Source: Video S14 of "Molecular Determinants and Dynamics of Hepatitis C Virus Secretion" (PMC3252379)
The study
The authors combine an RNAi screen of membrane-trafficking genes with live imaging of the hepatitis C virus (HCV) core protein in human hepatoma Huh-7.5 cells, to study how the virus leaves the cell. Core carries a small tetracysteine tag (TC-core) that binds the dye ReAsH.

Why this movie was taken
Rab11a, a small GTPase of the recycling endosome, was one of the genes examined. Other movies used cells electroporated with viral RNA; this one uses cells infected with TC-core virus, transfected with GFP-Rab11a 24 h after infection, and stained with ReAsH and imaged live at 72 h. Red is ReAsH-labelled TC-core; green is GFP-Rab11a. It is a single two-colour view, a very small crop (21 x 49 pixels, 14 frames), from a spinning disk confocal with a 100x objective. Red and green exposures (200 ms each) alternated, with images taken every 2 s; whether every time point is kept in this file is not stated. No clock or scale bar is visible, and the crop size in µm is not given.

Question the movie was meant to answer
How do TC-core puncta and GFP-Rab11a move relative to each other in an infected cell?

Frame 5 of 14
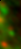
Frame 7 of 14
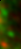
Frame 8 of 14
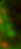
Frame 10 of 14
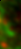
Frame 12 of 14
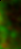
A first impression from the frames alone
Rab11a membrane stretches first and core catches up: a possible inchworm-like carrier. Seen: the Rab11a compartment elongates in frame 6. In frame 7 it is compact again slightly ahead, and its core neighbour has shifted the same way. A larger version follows. In frames 8-9 Rab11a membrane lies well ahead in a patchy line while core lags; by frame 11 core partly overlaps the rear of the Rab11a membrane. The frame 6 stretch already points roughly along the later route. Known: motors can pull tubules from recycling endosomes in other cells. Inference: a motor pulls the front of a deformable membrane, and core sits on or is linked to its rear, moving when tension is released. This differs from a rigid vesicle carrying core and could explain why core and Rab11a are offset yet travel together. The first cycle is small and the second has sparse sampling.

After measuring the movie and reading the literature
Rab11a membrane spreads as HCV core moves along
In one event in one movie, a compact Rab11a membrane turns into a patchy streak along a path that a hepatitis C core spot also travels; the membrane's front gets ahead of the core, but the membrane as a whole does not move first, so an inchworm-like gait is not shown.

The first reader saw a Rab11a compartment stretch, recover, stretch further and be caught up by HCV core, and proposed an inchworm-like carrier. The deciding tests (whether the green patches are connected, whether core is attached, whether motors pull) cannot be run on this clip. What can be tested mostly goes against that gait.

What is seen, in one event: through frame 7 a compact Rab11a spot sits about 6 px (1 µm) below a weak core spot. In frame 8 it becomes a patchy streak down the route. Strip intensity stays within about 10%, falling above and rising below, so signal is mainly redistributed. The 9% rise in frame 8 allows some membrane to enter from the hazy left edge. The streak is too long to be motion blur.

Part of the claim holds. The leading green patch goes from 6 px ahead of core to 14-15 px in frames 8-9, then 3 px in frame 11: one lead and one catch-up.

The mechanism does not follow. First, neither of the two proposed cycles is clean. The frame 6 stretch resembles elongations in frames 1 and 3 that no core step followed, and the neighbour endosome elongates in frame 6 as well; the first step is near positional wander. Second, the bulk of the membrane does not move before core. Over frames 4-9 a one-frame core delay is best in 0 of 72 analysis settings, and simultaneous movement in 68. Core and centroid steps match in 2 of 4 intervals; in the other two core is faster, and over all frames core-earlier fits marginally better, which also counts against my simple shared-ride reading. Third, "core behind Rab11a" may be partly optical: red and green share a displacement of about 2 by 4-5 px in most regions tested, larger than the 0-2 px in four other movies, though only about three spots are involved.

Exposure timing does not explain the lead: in the VAMP1 movie the marker lags core by about 0.36 s, the opposite sign. I saw no repeat in the other movies, but my automatic streak measure failed its control, so absence is not proven.

I favour co-transport with a deforming or fragmenting recycling compartment; unlinked carriers on one path are the main rival. The paper prints this clip as Fig S11B and uses it for co-trafficking only. Motor-associated endosome elongation and Rab11A-linked recycling tubules are already known. What remains is one undiscussed instance of a known kind of membrane behaviour.

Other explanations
1. Separate Rab11a vesicles and a separate core carrier on one path, no link. About 30%. For: discrete patches in frame 8; core is faster in 2 of 4 intervals; front lead of 14-15 px then closure. Against: matched steps and near-constant centroid offset in frames 5-9. Not excluded.

2. Inchworm-like carrier. About 8%. For: frame 6 axis points roughly along the later route; front lead opens from 6 to 15 px and closes to 3 px once. Against: bulk membrane does not precede core (core-later lag best in 0 of 72 settings); core is inside the streak in frames 8-9; 0 of 2 clear cycles; earlier elongations without a core step; neighbour endosome elongated too.

3. Timing offset of alternating exposures as main cause. About 3%. In S15, marker lag slope is -0.18 (r = -0.77, 15 intervals, one mover, some tracked positions near image edge), about 0.36 s. At 8 px per frame that is about 1.4 px, opposite in sign. Assumes the same channel order in S14.

4. Focus change, bleaching or unrelated membrane entering from the edge. About 9%. Red fades, and the strip rises 9% in frame 8; but the bright red spot and lower endosome persist in frames 7-10.

Modifier, not exclusive: fixed channel misregistration, about 35%. Best red-green shift is (1-2, 4-5) px for the whole crop; the upper and lower regions give (2,5) and (2,4) in frames 1-6, but a middle region gives (1,3) and late frames vary, (1,2) to (1,5). Other movies give 0-2 px. Only about three spots, so a real spatial offset is equally possible. ReAsH bleed-through is negligible (k = 0.012), so cannot serve as a fiducial.

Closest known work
Nearest: PMC3252379 (opened), the same clip as Fig S11B. Same: core and Rab11a on one path. Left over: the spreading of the membrane and the order of movement are visible but not discussed in the text I read.

PMC4071412 (opened): review; early endosomes pause and elongate intermittently as if under opposing forces before reversing (citing Soppina 2009, not opened), and motors help elongate tubules. Same kind of deformation; no HCV core or Rab11a carrier.

PMC9081326 (opened): KIF13A associates with Rab11A and shapes recycling endosome tubules; no virus.

PMC4021352 (opened): motor-driven tension, shape and domain polarity in ER-to-Golgi carriers; different carrier.

PMC9262236 (opened): RSV ribonucleoproteins move with Rab11a vesicles; different virus, no stretch cycle in passages read.

PMC10411793 (opened): ApoE/HCV trafficking with CD63 endosomes; different marker.

PMC3120830 (abstract only): influenza RNPs on Rab11 recycling endosomes.

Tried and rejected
Motion blur (speed far too high). Exposure lag (small, wrong sign in S15). Bleed-through (k = 0.012). Global drift (bright red spot y 44.0 to 44.7 over frames 1-8). Fits of the lower endosome in frames 10-12 were discarded because incoming green merges or the fit fails. One-dimensional red-green cross-correlation was unstable because of edge spots. The p90 front estimate is dominated by haze in frames 1-6 and not used. The automatic streak-length measure failed its positive control and is not used as evidence of absence. S8 peak tracking in frames 34-41 had red and green within about 3 px in 7 of 8 frames; in frame 36 the green peak jumped to another spot.

